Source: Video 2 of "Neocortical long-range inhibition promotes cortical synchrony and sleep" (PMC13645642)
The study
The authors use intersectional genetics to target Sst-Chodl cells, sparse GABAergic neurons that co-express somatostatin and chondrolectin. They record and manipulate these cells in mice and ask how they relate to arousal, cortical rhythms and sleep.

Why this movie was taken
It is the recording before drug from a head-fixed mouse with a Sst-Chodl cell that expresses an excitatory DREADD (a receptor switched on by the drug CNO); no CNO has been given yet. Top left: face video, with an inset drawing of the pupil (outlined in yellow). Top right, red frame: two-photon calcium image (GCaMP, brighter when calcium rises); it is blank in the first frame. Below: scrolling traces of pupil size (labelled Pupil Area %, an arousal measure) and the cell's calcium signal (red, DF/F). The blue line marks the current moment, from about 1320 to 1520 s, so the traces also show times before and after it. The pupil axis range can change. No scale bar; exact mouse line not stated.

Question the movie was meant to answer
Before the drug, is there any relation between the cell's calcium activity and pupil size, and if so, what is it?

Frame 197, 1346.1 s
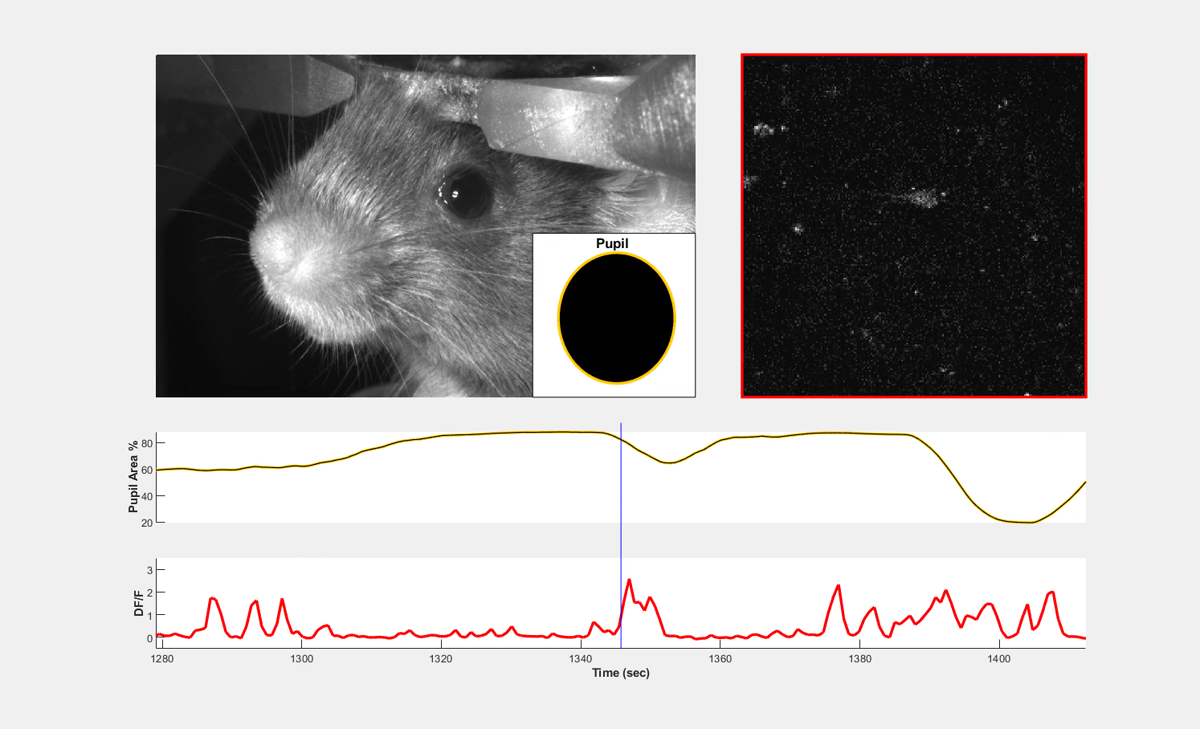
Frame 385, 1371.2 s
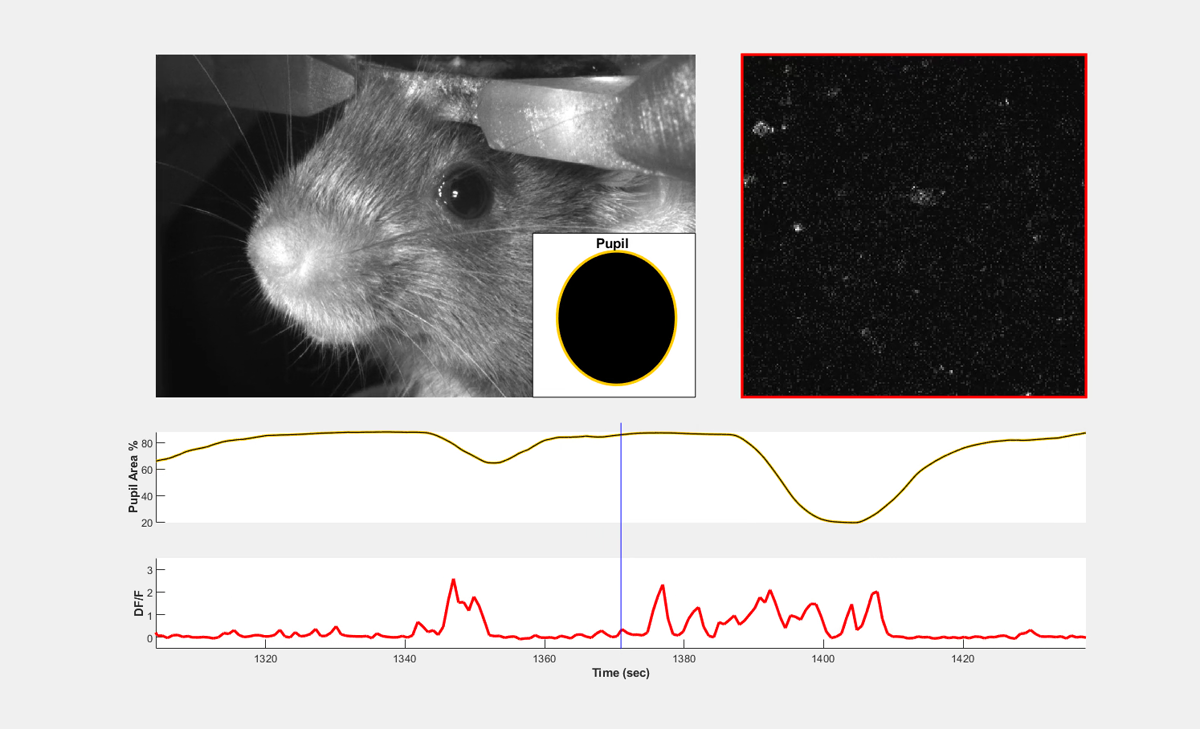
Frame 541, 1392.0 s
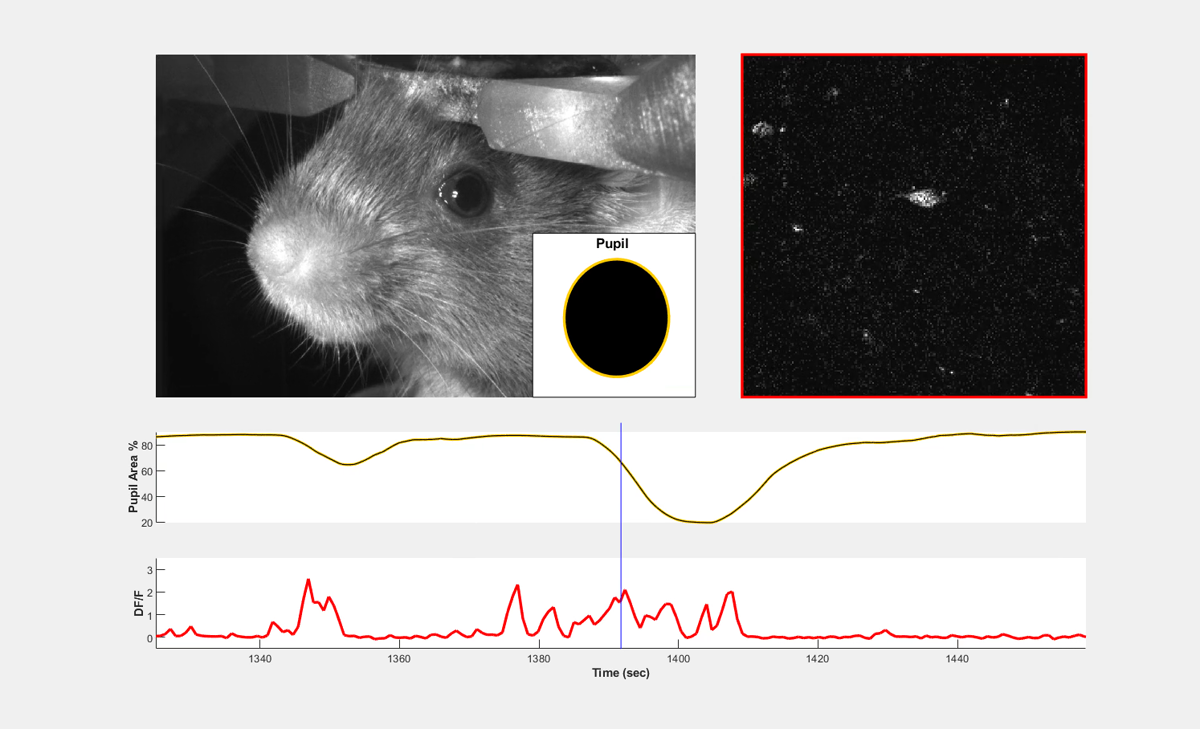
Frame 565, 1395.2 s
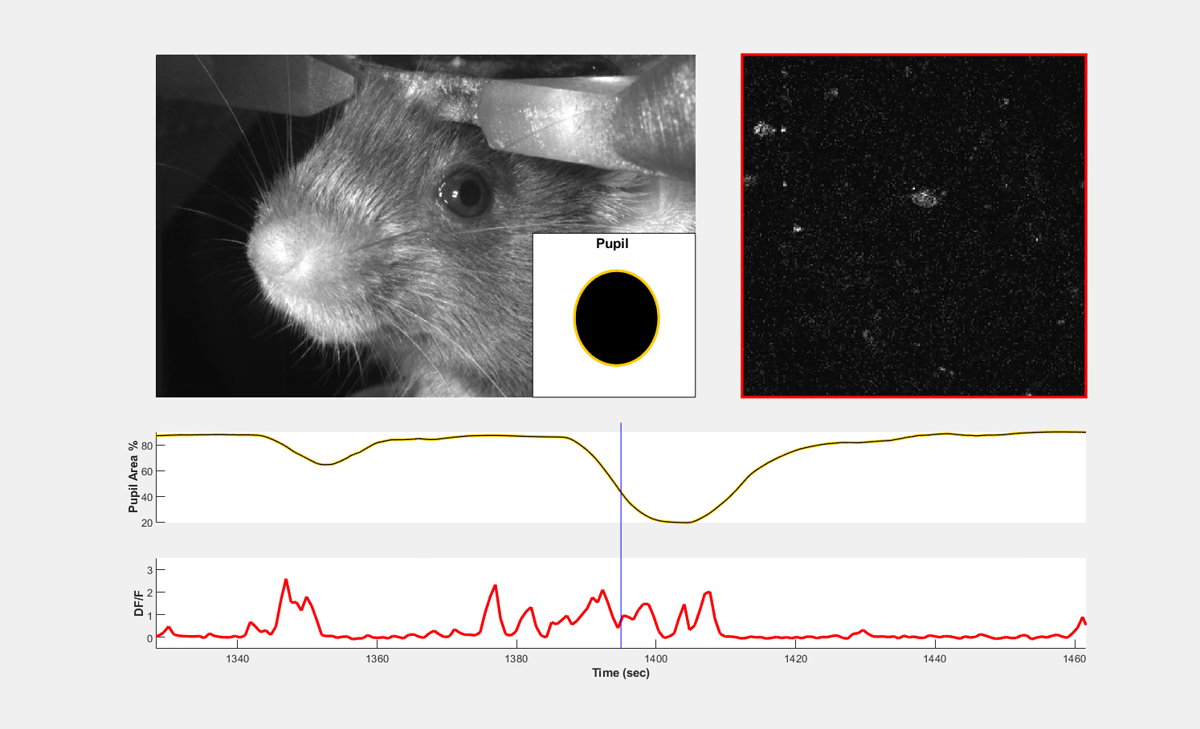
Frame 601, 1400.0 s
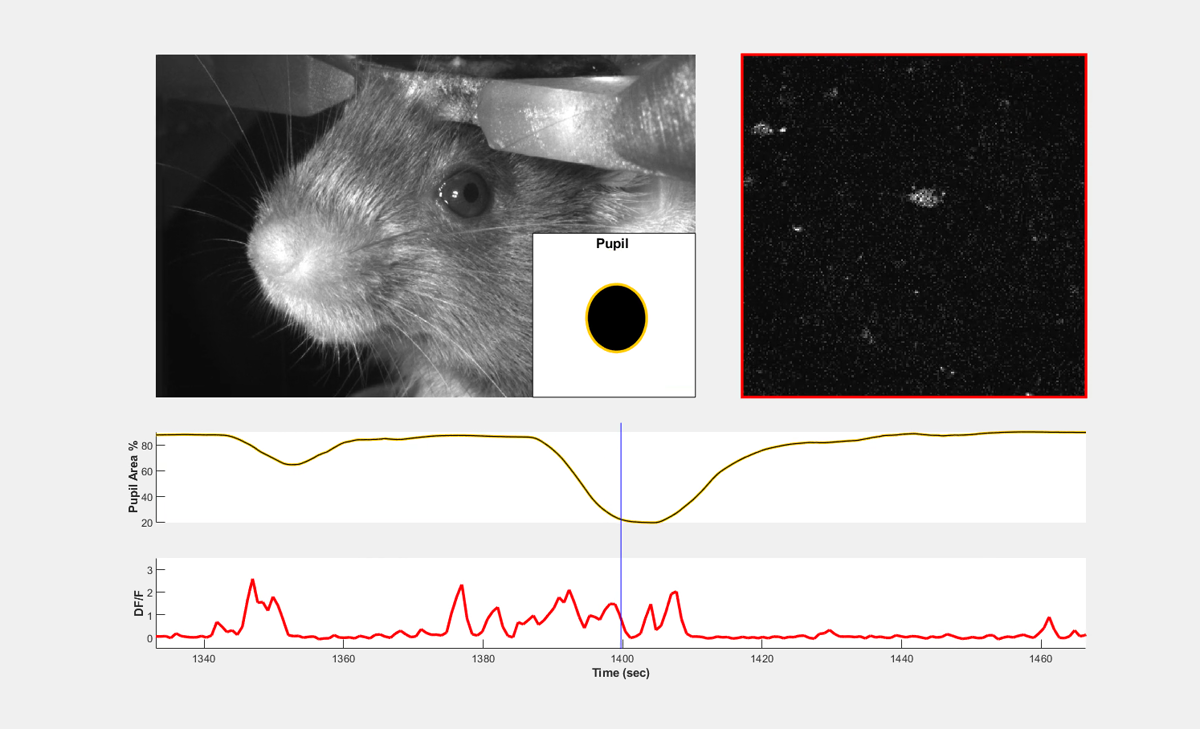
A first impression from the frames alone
Firing duration, not peak calcium, scales with the depth of the arousal dip. Seen: peak DF/F is about 2.6 in the shallow dip (pupil to 65%), 2.1 in the 20% dip and 2.5 in the 13% dip. Wide-pupil transients also reach 2.3 (1377 s) and 2.0 (1569 s). Active time grows from about 7 s to 24 s to 30 s as the dips deepen. Inference: the cell may work as a gate with a similar burst strength each time, with the duration of the permissive state setting how far the pupil falls. A low-pass filter on one shared brain-state variable would give the lag, the up/down asymmetry and the depth-duration relation together. A plain linear filter of calcium does not suffice, because the large transients at 1377 and 1569 s, and three transients near 1287-1297 s, were not followed by prompt matching constrictions. A threshold or a second input seems to be needed.

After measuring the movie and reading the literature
Longer cell activity accompanies deeper pupil dips
In one recorded cell of one mouse, the three longest spells of activity all came with a shrinking pupil and five short ones did not, although the calcium peaks were of similar size; three dips are too few to establish a scaling law, and the cause is untested.

The test this claim most needs, many dips with brain-wave scoring and fixed-strength stimulation of varied length, cannot be run here. The movie has one cell, one mouse and three complete pupil dips.

Within that, the reader's numbers hold. Dips to 65, 20 and 12.5% had peaks of 2.5, 2.1-2.3 and 2.5 but 6, 20 and 28 s of activity. From a dilated pupil, 3 of 3 bouts lasting at least 6 s were followed by clear constriction and 5 of 5 lasting at most 3.6 s were not; a ninth cannot be scored. Saturation is not the reason, since the same cell exceeds 3.5 after CNO.

The graded claim, that depth scales with duration and not peak, is not established. Merging longer gaps reverses the order of the two deep dips. Across all bouts, integrated calcium does about as well as duration, and under some definitions the peak does better. The shallow dip also constricted more slowly, and part of the activity in the 20% dip came after the pupil had already fallen. A 40 s partial trough had a mostly silent cell.

The simplest account is one drowsy state that affects both cell and pupil. A leaky filter of calcium fits well overall (R2 0.87-0.90), above all 59 circular shifts, yet errs considerably on held-out dips and wrongly predicts dips after the 1377 and 1569 s transients. A higher amplitude threshold makes it worse. I tested whether all dips follow one course cut off at different times: the two deep ones agree, the shallow one does not. That version is withdrawn.

The single cell is unlikely to drive the pupil: after CNO it is active 98% of the time while the pupil ranges from 6 to 98%, and ablation of related cells left the pupil unchanged. A population effect is untested.

One caution is useful. The plotted pupil is smoothed over about 8 s. In the film the eye opens at 1409 and 1501 s, just after the cell falls silent; the plot shows recovery from 1404 and 1497 s, before it does. Lag and asymmetry should not be read from the plot.

The source paper reports the low-arousal coupling, near-simultaneous tracking of delta, and no relation of mean calcium to sleep-bout duration; its survival models had no predictive power for bout duration. Its main and extended figures were not available, only legends. What remains new is small: one cell's active time against pupil depth.

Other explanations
1. This cell's firing duration drives constriction (about 5%). For: calcium precedes raw constriction by 1.4, 5.7 and 5.3 s. Against: after CNO it is above DF/F 0.5 for 98% of the time while the pupil ranges from 6 to 98% (r +0.25). Ablating type-I nNOS cells in somatosensory cortex left pupil size unchanged (PMC12604857). A whole-population drive is not excluded.

2. Real threshold or second input (about 20%). For: filters predict 65-72% at 1377 s and 68-77% at 1569 s where the plot stays near 86-92%; the 3 of 3 and 5 of 5 split by bout length fits a minimum duration between 3.6 and 6.2 s. Against: raising the amplitude threshold lowers fit (relu at 1: R2 0.74; binary at 1: 0.84), and the on/off model still predicts false dips. A pupil at ceiling, nearly filling the visible eye, would hide small effects.

3. Peak or integrated calcium sets depth. Not excluded: AUC equals or beats duration in several bout definitions and peak in some.

4. GCaMP saturation caps peaks (about 3%): against, post-CNO values exceed 3.5.

5. Plot smoothing makes lag and asymmetry: true in part. It makes the pupil seem to recover before the cell stops. It does not make the deep dips, which the eye shows.

6. Chance order: 1 in 6 for three dips in full rank; not excluded.

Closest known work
Nearest: PMC13645642 (opened), the source paper. Same cells, same low-arousal coupling, linear calcium-to-delta prediction. It tests delta and sleep-bout length; what is left as new is only active duration against pupil-dip depth, in 3 dips of 1 cell.

PMC12604857 (opened): type-I nNOS ablation lowers delta, not sleep amount or pupil size.
PMC11871316 (opened): human pupil tracks arousal in sleep, with mouse work cited; no recordings from these cells in the passages read.
PMC9279161 (opened): interneuron subtypes vary with pupil and locomotion; no duration-depth result in the passages read.
PMC7758068 (opened): head-fixed mice sleep; hemodynamics.
Yuzgec et al. 2018: seen only as a citation, a lead.

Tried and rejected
1. Common constriction course cut off at different times: held in 2 deep dips, failed in the shallow one under both alignments and by eye brightness. Withdrawn as a general account.
2. Leaky filters (linear, binary, relu, squared, square-root; 1 and 2 poles) fit on two dips, tested on the third: no decisive winner.
3. Higher amplitude threshold: fits worse.
4. Saturation as a cap: rejected.
5. Face video offset: unlikely for the most part, since half-levels nearly align while starts and ends spread; a shift near 1 s is not excluded.
6. Raw pupil area at wide dilation jumps with face movement; eye brightness used as check.
7. Rate of pupil change against calcium: r -0.55, weaker than delayed pupil (-0.66 at 7.4 s).
8. Eight literature searches found no paper on active duration against pupil depth; the classic sleep-active nNOS papers were not returned.

